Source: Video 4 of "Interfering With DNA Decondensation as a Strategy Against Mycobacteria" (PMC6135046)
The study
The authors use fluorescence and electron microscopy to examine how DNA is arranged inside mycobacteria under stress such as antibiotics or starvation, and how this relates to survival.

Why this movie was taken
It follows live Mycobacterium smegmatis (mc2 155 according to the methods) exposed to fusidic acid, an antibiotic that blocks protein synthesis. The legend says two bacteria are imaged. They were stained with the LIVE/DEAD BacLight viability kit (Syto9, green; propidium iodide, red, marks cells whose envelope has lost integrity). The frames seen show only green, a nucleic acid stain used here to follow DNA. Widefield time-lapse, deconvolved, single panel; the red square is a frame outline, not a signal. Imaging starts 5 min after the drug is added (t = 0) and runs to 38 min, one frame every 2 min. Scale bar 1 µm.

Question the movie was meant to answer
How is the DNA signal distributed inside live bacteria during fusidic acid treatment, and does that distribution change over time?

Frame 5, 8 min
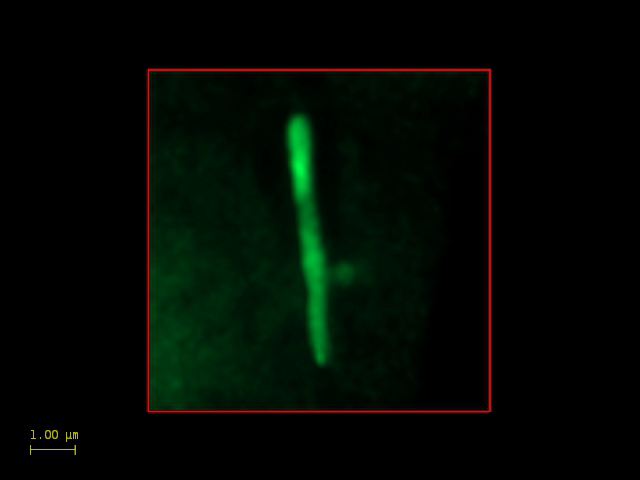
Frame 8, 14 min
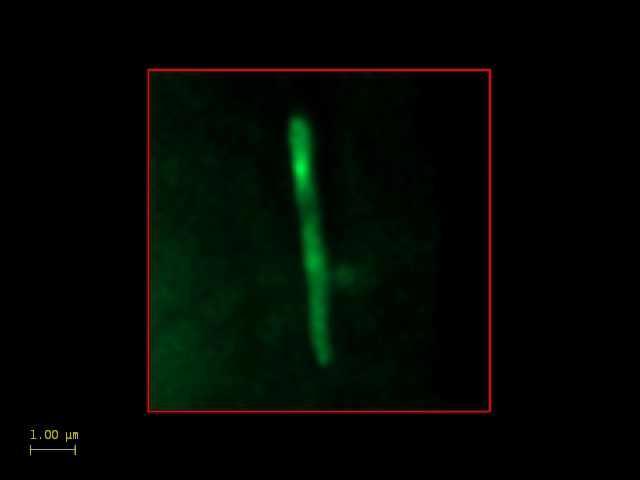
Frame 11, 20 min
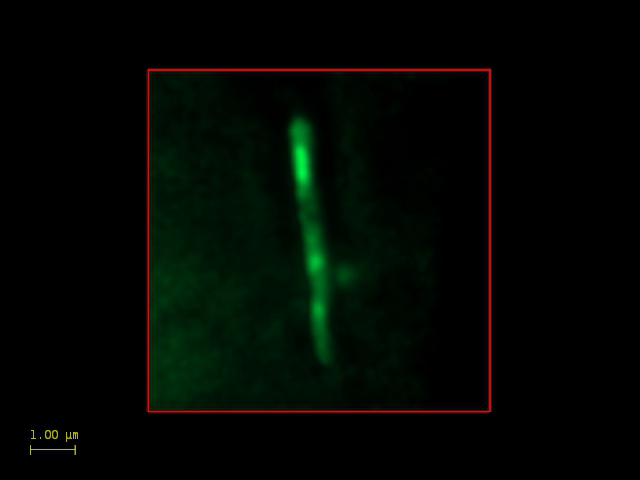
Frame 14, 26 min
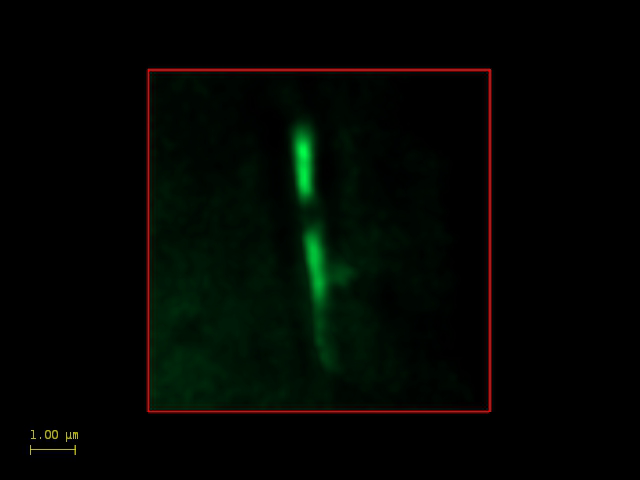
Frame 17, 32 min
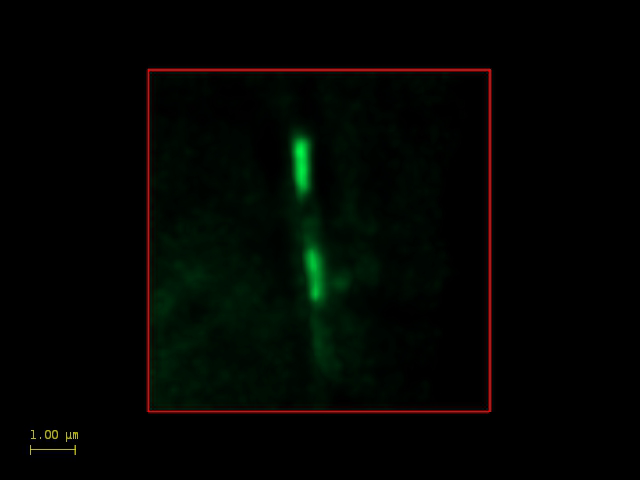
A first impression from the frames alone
Each nucleoid passes through a transient dense focus that then evens out into a rod. Seen: compaction is not a uniform shrinkage. In the strong stretch, Syto9 first sharpens into one short core (14 to 18 min), which lengthens at 20 to 24 min and becomes an evenly bright rod by 26 to 28 min. The weaker stretch repeats this later: one focus at 16 to 18 min, clumps at 20 to 24 min, then a rod from 26 min. In both, the former focus appears to end up inside the rod, near the shallow dip between the two lobes, and is no longer the maximum. Inference: this resembles nucleation at one site followed by spreading along the DNA, as cooperative bundling by DNA-binding proteins might give. A uniform loss of translation-linked expansion alone would more simply shrink the whole nucleoid. Redistribution of Syto9-bound RNA or a focus change could mimic part of it, and the dip position is close to the resolution limit.

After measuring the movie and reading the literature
Bacterial DNA gathers in clumps before forming rods
In one antibiotic-treated mycobacterial rod (two cells by the paper's legend), the stained DNA did not shrink evenly: one of its two DNA masses briefly showed a single sharp spot that flattened into a rod, and in the other two spots drew together and joined.

What is missing comes first: there is no untreated live control, raw z-stack or DNA-packing marker, and the only other suitable movie, Video 3, gives 0 clear repeats in 10 cell segments. Most segments there narrow steadily, although neighbours contaminate them. The finding therefore rests on two DNA masses in one field.

The first reader saw each mass pass through a dense focus that evened into a rod, and read it as nucleation and spreading. Frames are apparently self-scaled, so I measured shape and share of total signal.

In the upper mass the transient is real in the pixels. The bright stretch narrows from about 50 px to 22 px (0.48 µm) at 16 min and widens to 45 px at 26 min. The core's share rises from 6.7 to 8.3 thousandths per pixel, falls to 7.2 at 24 min, then rises again; early scatter is 0.18. Lateral width is stable, so gross defocus is unlikely. A two-pattern mixture and a whole-cell displacement both miss the focus.

The lower mass narrows too but differs. A second clump lies 48 px from the focus at 20 min, 32 px at 24 min, and has joined it by 26 min. The first focus does not lose share overall and by continuity becomes the upper lobe. Drift of up to 9 px by 30 min leaves its exact place relative to the dip unsettled. Weak maxima exist at both places at t=0. Supplemental Figure 4B shows the lower focus and clumps in another rendering, but a less distinct upper focus.

The simplest account is coarsening of a beaded nucleoid. Figure 5A, with DAPI in fixed cells, shows beads in controls and short rods, one two-lobed, after fusidic acid, supporting the start and end. The joining is seen in 1 of 2 masses; that it is DNA coalescence, and that the drug rather than light causes it, is inferred. A bundling protein starting at one site is neither needed nor testable here. RNA-bound dye and deconvolution near the resolution limit remain possible.

The paper reports condensation and prints these stills, but I found no account of an intermediate in the text read. Nearest is PMC6761567, where nalidixic acid turns M. smegmatis HupB beads into one or two uniform patches; in E. coli, nearby nucleoids fuse when translation is blocked. What is left as new is the order of events in one field, a modest example of known behaviour.

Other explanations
1. Nucleation at one site then spreading by bundling proteins (first reader). For: upper core appears first, then flanks fill and core share falls (1 of 2). Against: the lower rod arises by joining of clumps and its focus keeps gaining; maxima pre-exist. No protein marker, so untested. About 10%. The only related test in the paper, loss of three SMCs, did not stop condensation, but SMCs are not the only packers.
2. Even shrinkage. Against: a whole-cell displacement model misses the upper core by about 1.4e-3; a separate affine fit per nucleoid was not made. For: Video 3 segments mostly narrow steadily. About 8%.
3. Redistribution or loss of RNA-bound Syto9 (RNA binding is general knowledge). For: diffuse signal between masses falls in parallel. Against: a two-pattern mixture fails at the focus, though a third pattern could fit; end state matches DAPI in Figure 5A. About 10%.
4. Deconvolution, focus or display. For: deconvolved from 4-5 sections 0.5 µm apart, self-scaled, dip near resolution. Against: stable lateral width; Supplemental Figure 4B, a different rendering of the same data, shows lower focus and clumps, but its upper focus is less distinct, which weakens that part. About 12%.
5. Light or dye damage as trigger: not excluded; concerns cause, not the shape change.

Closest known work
PMC6761567 (opened, passages), nearest: M. smegmatis HupB-EGFP, nalidixic acid; chromosome shrinks in about 29 min and the bead-like pattern is replaced by one or two uniform patches, with profiles over time (n = 5 representative cells). Same species, beads-to-patch change and end state. Differs: drug, marker, no focus stage or stepwise joining in the passages read. Left as new: the order of events under a translation blocker, seen in one field.
PMC12187137 (opened, passages): E. coli, chloramphenicol; nearby nucleoids fuse, well separated ones do not, explained by polysome-DNA repulsion. Same kind of fusion; different species and drug.
PMC4488752 (opened, passages): E. coli, chloramphenicol shrinks nucleoid length and width in 0-5 min; no focus stage in passages read.
PMC11304721 (opened, passages): same laboratory, M. abscessus condensation with zafirlukast; no live intermediates in passages read.
PMC3973593 (opened, passages): Salmonella, chloramphenicol condenses nucleoid; no intermediates.
van Helvoort 1996 (fusion of nucleoids under chloramphenicol): title seen in a check, not opened.

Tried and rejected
First kymograph had a clipped search window; redone along the cell axis. Peak brightness over time rejected because frames are self-scaled. Fixed-row shares after 30 min are unreliable because everything drifts. Landmarks for drift (appendage, pole edge) disagree by several px at 22-28 min, so no drift-corrected profile was used. Mixture and displacement models were fitted between 6-10 and 26-30 min; both fail at the upper focus. Video 3 widths depend on threshold and neighbours. Cooperative nucleation could not be tested.

